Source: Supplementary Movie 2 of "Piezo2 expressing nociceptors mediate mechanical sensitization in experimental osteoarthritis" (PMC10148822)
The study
The authors delete the mechanosensitive ion channel Piezo2 from nociceptors (pain-sensing neurons) in mice, using Nav1.8-Cre, and test what the channel does in joint pain models.

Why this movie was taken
It shows the L4 dorsal root ganglion, which contains cell bodies of neurons supplying the knee and hind paw, in a living, isoflurane-anaesthetised, naive adult male mouse lacking one Piezo2 copy in Nav1.8 neurons (Nav1.8-Cre; GCaMP6s; Piezo2 fl/+). Supplementary Movie 1 is the control without the deletion. Nav1.8 neurons express the calcium sensor GCaMP6s (shown in grey, brighter when calcium rises). Single panel, two-photon, 10x air lens, acquired at 0.7 Hz (about 1.4 s per frame). The movie covers baseline (label BL), then 30 g and 100 g of force applied to the knee with calibrated forceps. The 90 frames probably are three 30-frame recordings joined, with pauses of at least 3 min between stimuli; methods give 10 frames before, 10 during and 10 after each force. Scale bar 100 µm.

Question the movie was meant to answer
Do neurons in this ganglion change their calcium signal when force is applied to the knee, and if so how many, where and how strongly at each force?

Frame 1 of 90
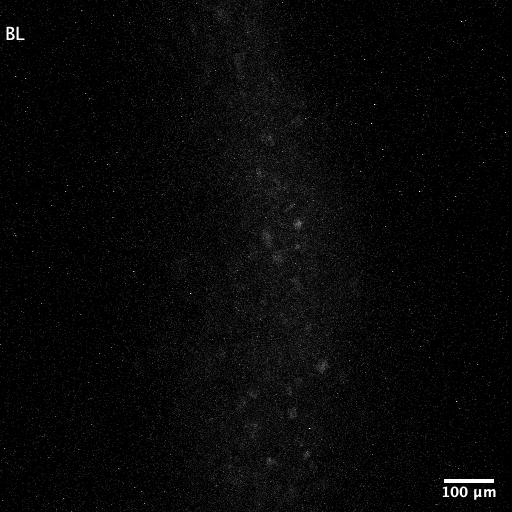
The L4 dorsal root ganglion houses the cell bodies of sensory neurons whose peripheral axons reach the knee and hind paw and whose central axons enter the spinal cord. In nociceptors, firm pressure opens mechanically gated channels such as Piezo2 at the nerve endings. If the depolarisation is large enough, sodium channels including Nav1.8 help carry it as action potentials, which also invade the soma and open voltage-gated calcium channels there. GCaMP6s therefore reports spikes arriving from the joint, not force on the ganglion itself. After a single spike in these neurons its signal decays with a time constant near 0.7 s (PMC5898788), so sampling every 1.4 s should catch bursts but can miss lone spikes. Knee squeezes will test whether neurons with one intact Piezo2 copy still send that signal. Only some L4 neurons innervate the knee, so probably only a few should respond.

At baseline the ganglion looks quiet. A dozen or so Nav1.8-lineage somata, roughly 15–25 µm across and so in the small-diameter range typical of nociceptors, glow weakly along the ganglion's long axis, and none is strongly bright. This fits low resting calcium in unstimulated, anaesthetised nociceptors, which usually fire little spontaneously. Many silent neurons are probably hidden, because resting GCaMP6s is dim, and one frame cannot separate the faint cells' activity from differences in expression or depth.

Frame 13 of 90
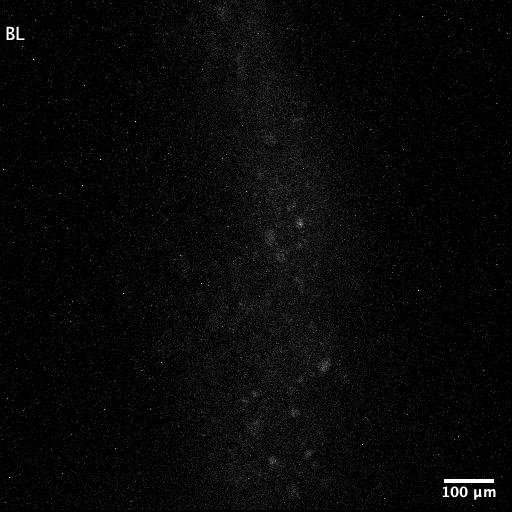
The ganglion stays at rest: over about 17 s of baseline, no soma shows a burst-like calcium rise. The small bright soma of the mid-ganglion cluster holds its level within about 10%. The bright neuron farther along the edge loses nearly half its signal in frames 2, 4 and 6 but recovers fully in between, then stays steady. A calcium transient would rise from the resting level and decay rather than switch off for single frames, so breathing probably lifts this cell briefly out of focus. A faint soma across the ganglion tends to brighten in those same frames, as expected if the section tilts.

The steady glow suggests more sensor, a better focal position or somewhat higher resting calcium, although slow, regular firing could also hold a soma at a constant level. The faintest cells come and go only within noise and this movement, so their changes cannot be read as firing.

Losing one Piezo2 copy therefore brings no obvious spontaneous bursting in the visible neurons, as expected for a channel that needs mechanical force to open. Single spikes could still be missed. This level is the reference for the 30 g and 100 g squeezes.

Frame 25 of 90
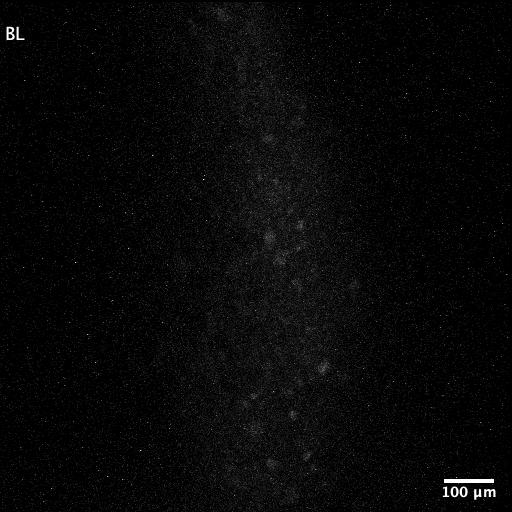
The ganglion remains at rest, and after about 34 s of baseline no neuron has shown a clear burst-like calcium transient. The brightest small soma of the mid-ganglion cluster dims by about a fifth in frame 23 and a third in frame 25, but returns to its usual level in the frame between, while its larger neighbour keeps its glow. The neuron farther along the edge shows a similar one-frame dip at frame 22. Because these losses are single frames with full recovery, and the somata shift by only 2 µm or so, the cells have probably slipped out of the focal plane with breathing. A fall in calcium after low-rate firing would not reverse in one frame and has no preceding rise to support it.

A faint soma at the ganglion's edge is just visible, but it also came and went earlier, so it is not newly active. The longer quiet period strengthens the case against frequent bursting in these visible neurons. It also sets a caution for the squeezes: a force-evoked response should exceed such movement-sized changes and rise in individual cells over more than one frame.

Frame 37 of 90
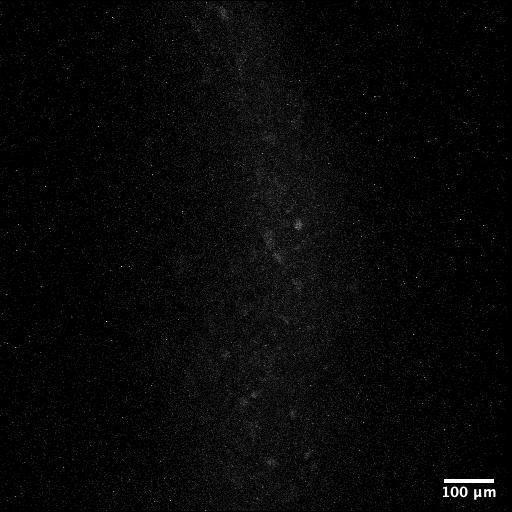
The ganglion has probably entered the lead-in to the 30 g squeeze, and its neurons are still at rest. The baseline label is gone by frame 31, where the background level also steps down, so the second recording probably begins here. A pause of minutes may therefore be hidden, and no soma shows a burst-like calcium rise on either side of it.

The clearest change is a loss. The bright neuron farther along the edge dips for one frame at 29, is back near its usual level at frame 30, and then falls to less than a fifth across the join, leaving only a small faint spot that stays weak through frame 37. A change of focal depth between recordings probably explains most of this, because its outline shrinks as well as fades while its mid-ganglion neighbours hold their level. The end of slow, steady firing during the hidden pause remains possible, since its earlier glow could have included raised calcium. The small mid-ganglion soma loses about a quarter of its signal in frame 36 and recovers in frame 37, again as breathing or noise would produce. These unequal changes make the new pre-squeeze frames the safer reference for each cell.

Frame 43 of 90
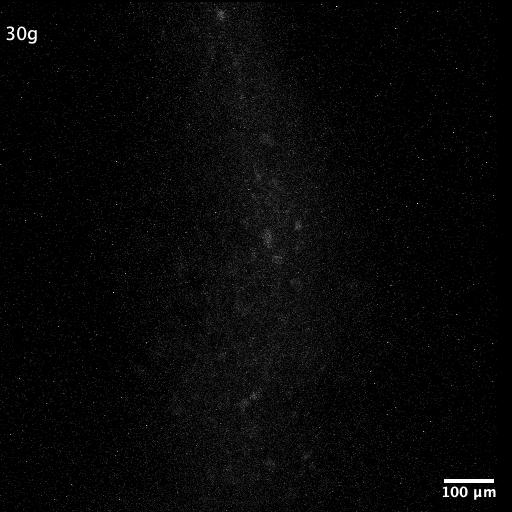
The 30 g squeeze begins at frame 40, confirming the lead-in, but in the first 4 s or so no neuron produces a calcium transient that can be separated from movement. GCaMP6s rises within a frame of a strong spike burst, so a vigorous knee response should already show.

The ganglion is instead displaced by about 20 µm from frame 41, seen in the realigned image border, and its signal redistributes. Along one flank many somata and the diffuse tissue glow dim together, including the small mid-ganglion soma and several cells toward the wide end, while the opposite flank brightens. The larger mid-ganglion soma and, more strongly, a soma at the narrow tip gain signal with it. Knee force probably tilts the ganglion through the focal plane, since spikes would not darken one whole flank. Weak firing in the larger soma or the tip soma could be added to this, but cannot be distinguished from it.

Knee endings may be carrying too few spikes to register here, or their somata may lie outside this plane. Silence so far cannot be blamed on the missing Piezo2 copy, since 30 g may be below threshold for many nociceptors.

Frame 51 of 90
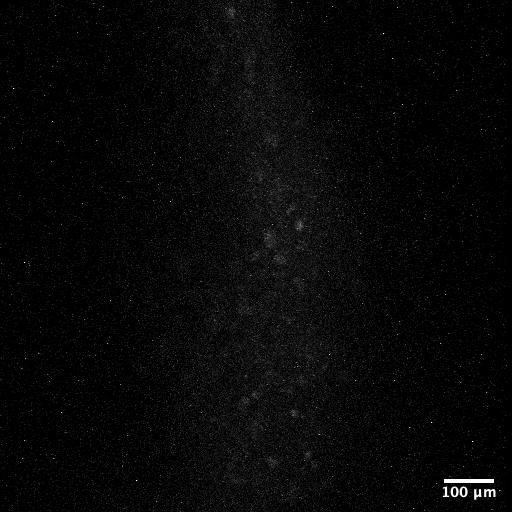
The 30 g squeeze ends at about frame 50, after roughly 15 s, and none of the visible neurons has produced a calcium transient that stands apart from the tissue's displacement. The larger mid-ganglion soma stays near its early-squeeze level. A small soma between this cluster and the narrower end is brightest at frame 44 and then holds a modest plateau, and the soma at the narrow tip also stays raised, while cells on the dimmed flank stay low. None of these shows the rise and decay of a brief burst. A sustained weak response in the two brighter cells is possible, but weakly supported.

As the label disappears at frame 51, the ganglion moves back and these gains and losses reverse together. The small mid-ganglion neighbour brightens only to its pre-squeeze level, and a small soma toward the wide end becomes clear again, so neither needs an off-response to explain it. Release probably returned the original section to focus. Speed alone cannot decide this, because GCaMP6s in these neurons can decay in about a second after a spike (PMC5898788). The stronger evidence is that brightening and dimming cells switch in the same frame.

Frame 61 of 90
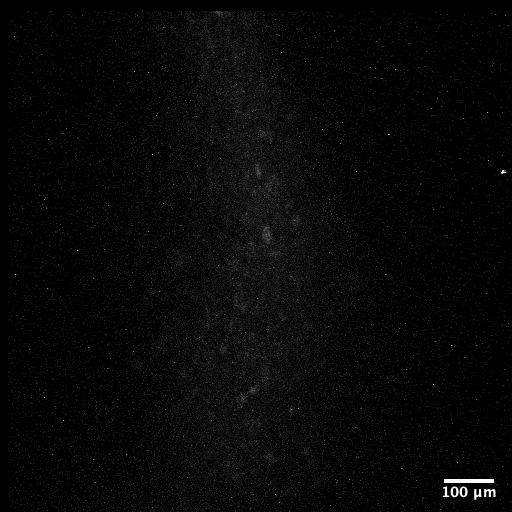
The ganglion settles back to rest after the 30 g squeeze, with no calcium transient in the roughly 12 s after release. The small mid-ganglion neighbour stays at its pre-squeeze level to frame 60 apart from a dip at frame 56, and neither overshoots nor decays as GCaMP6s would after a spike burst. Its brightening at release is therefore best explained by the return of the original focal plane. The other cells that faded or brightened during the squeeze are also back near their earlier levels. No visible neuron gives a convincing response to 30 g or to its release, although weak firing or responders outside this plane could be missed.

By frame 61 the third recording has probably begun, after a hidden pause. The small neighbour is now faint, while the larger soma is sharper, with a hint of a darker centre where the nucleus, which largely excludes GCaMP6s, would lie. A narrow soma toward the narrower end also stands out. These opposite changes coincide with a shifted image border and no force label, so they probably reflect a new optical section rather than firing. The 100 g squeeze needs this fresh baseline.

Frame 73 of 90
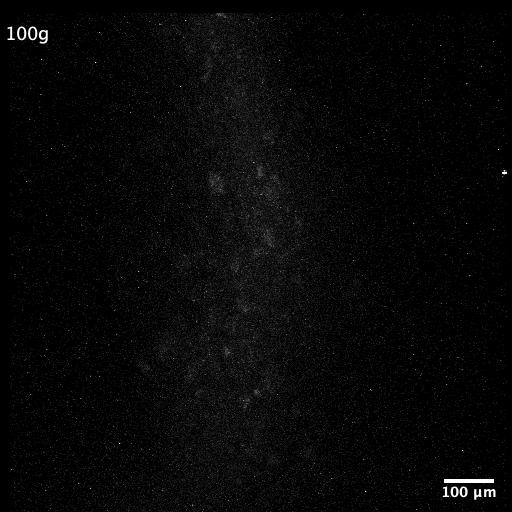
The 100 g squeeze recruits a few ganglion neurons, giving the movie's first convincing force responses, but one of them has already fired before the force label. That large soma, beside the narrow soma, brightens from frame 63, peaks at frames 64–67 and has nearly faded by frame 69. This rise and decay in one cell, while its neighbours hold steady, is what a burst of spikes would produce. Spontaneous firing or contact with the leg as the forceps were placed could cause it.

As the label appears at frame 70, the same soma brightens again for about two frames. A second soma, beside the elongated bright structure toward the far end, rises with it, shows a darker centre like a nucleus, and is nearly gone by frame 73. A third, across the ganglion from the narrow soma, climbs steadily from frame 71 and is brightest so far at frame 73. All three begin before the ganglion is visibly displaced at frame 73, so spike-driven calcium entry fits better than a focus shift. Different endings probably fire briefly or for longer under the same force.

These somata, roughly 30–45 µm across, are large for typical C-nociceptors. Nav1.8-Cre also marks medium-to-large neurons thought to be A-fibre nociceptors (PMC5986144), so they may be such cells. Knee mechanosensation thus probably persists with one Piezo2 copy, though this cannot show whether it is reduced.

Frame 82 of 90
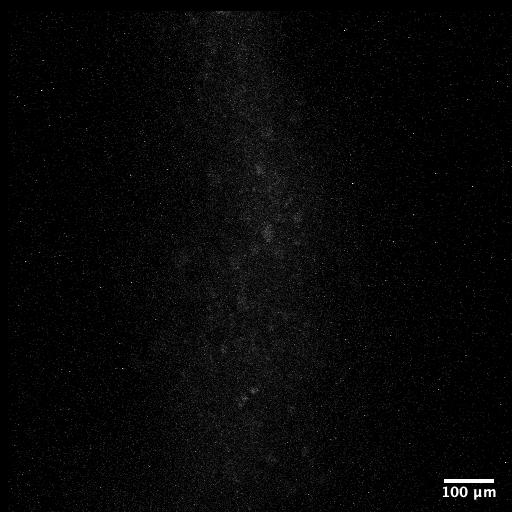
One neuron gives the clearest knee response, and its calcium signal falls before the 100 g squeeze ends. The large soma across the ganglion is strongest around frame 75, still bright at frame 76, drops to about a third at frame 77 and is nearly lost by frame 79, with the force label still present. Its endings probably fired for several seconds and then slowed or stopped. GCaMP6s in these neurons decays in about a second once spikes cease (PMC5898788), so the steep step is fast but possible. Piezo2 currents inactivate within tens of milliseconds, so a response lasting seconds more likely reflects tissue relaxation under the forceps or falling excitability of the axon.

The ganglion is also displaced by about 30 µm between frames 73 and 77. One flank fades and a thin chain of signal appears elsewhere, so part of the step may be loss of focus. When the force is released at frame 81 and the tissue returns, the same soma is faintly visible again through frame 82, above its pre-squeeze level. Either some calcium remained raised but out of focus, or the neuron fired weakly on release. The mid-ganglion soma returns to its pre-squeeze brightness, as refocusing would cause. The two briefer responders do not recover.

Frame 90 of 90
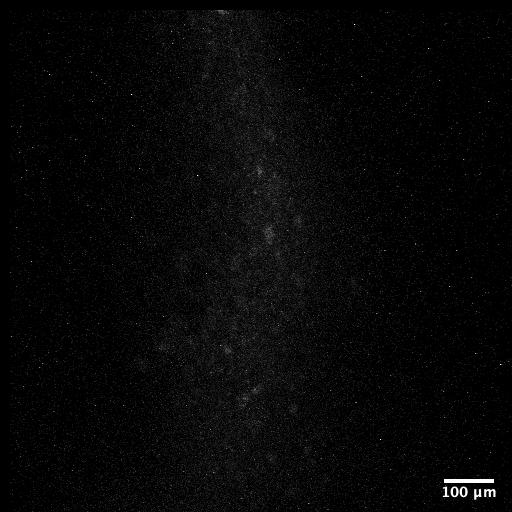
The ganglion returns to a quiet state after the 100 g squeeze, and no neuron shows a sustained late discharge in the roughly 11 s to the end of the movie. The faint residual glow of the strong responder is still just visible at frame 83 and is gone from frame 84, so any firing that outlasted the force ended within a few seconds. The mid-ganglion soma and the elongated structure toward the far end persist with only small fluctuations. A small soma near that structure is clearer at frames 83, 86 and 90 but fainter between them, which suggests breathing-related focus changes or noise rather than after-firing. The neuron that fired before the force stays dim.

Across the movie, 30 g evokes no convincing response, whereas 100 g recruits one neuron strongly and probably two more briefly. This fits a few high-threshold knee afferents still signalling with one Piezo2 copy, through that copy, other mechanosensitive channels or both. Whether the deletion reduces recruitment requires comparison with control animals, and neurons outside this plane remain uncounted.

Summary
Knee afferents turn firm squeezing into spikes at their endings. Spikes reaching the soma open voltage-gated calcium channels, and GCaMP6s reports the calcium entry. From 0 to about 43 s (frames 1–30), the same few Nav1.8-lineage somata glow weakly and none shows a clear burst-like transient. The 30 g squeeze (about 56–70 s, frames 40–50) displaces the ganglion by about 20 µm. One flank dims, the other brightens and both recover at release, so no response can be separated from movement. At about 89–94 s (frames 63–67), before the 100 g label, one large soma gives a clear transient, either spontaneous or from handling. During 100 g (about 99–113 s), it brightens again for two frames (70–71), as does a second soma. A third, dark at baseline, rises from about 100 s (frame 71), peaks near 106 s (frame 75) and is faint by 109 s (frame 77), before release. It is faintly visible again at frames 81–83. The ganglion is then quiet to the end, at about 127 s. These times omit probable pauses between recordings. Some Nav1.8 neurons therefore probably still signal knee force with one Piezo2 copy, using that copy, other channels or both.

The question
Yes at 100 g, in few cells. At 30 g no visible neuron responds convincingly (frames 40–50). At 100 g one neuron responds strongly, across the ganglion from the narrow soma and toward the narrower end (frames 71–76). Two more probably respond briefly at frames 70–71: one beside the narrow soma, which also fired before the force, and one beside the elongated structure toward the far end. All three begin before the ganglion moves at frame 73, which argues against a focus effect. The strong responder's local brightness roughly triples, before correcting for background. In the control movie, about 20 somata rise by at least half at 30 g and more than 25 at 100 g by one count; the same count here finds none at 30 g and only the strong responder as a full-sized cell at 100 g. This is in the direction expected if losing one Piezo2 copy reduces recruitment. However, each movie is one animal, the control ganglion is brighter and more cells are in view, and force was given once, so neither a threshold nor an effect of the deletion is established.

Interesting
1. The three responders are roughly 30–45 µm across, larger than most resting somata here (about 18–26 µm). They may be Nav1.8-lineage A-fibre nociceptors rather than C-fibre cells; Nav1.8-Cre does mark medium-to-large neurons of that likely type (PMC5986144). Confidence is moderate to low, because scatter and defocus enlarge cells. Retrograde tracing from the knee, followed by NF200 and CGRP staining of the imaged cells, would test this.

2. The strong responder's calcium falls while force continues, then is faintly visible again on release. Spiking may adapt through tissue relaxation or falling axonal excitability, with a weak off-response, or a displacement of about 30 µm may have hidden a slower decay. Confidence is low to moderate. Faster volumetric imaging with a calcium-insensitive reference, or teased-fibre recording during held force, would separate these.

3. The brightest resting neurons give no convincing response, while the strong responder is nearly invisible at rest. Resting glow may reflect sensor level or focus rather than readiness to fire, so counting only cells visible at baseline would miss responders. I am fairly confident of the pattern, but not its cause. Repeated squeezes with a co-expressed static marker would test it.

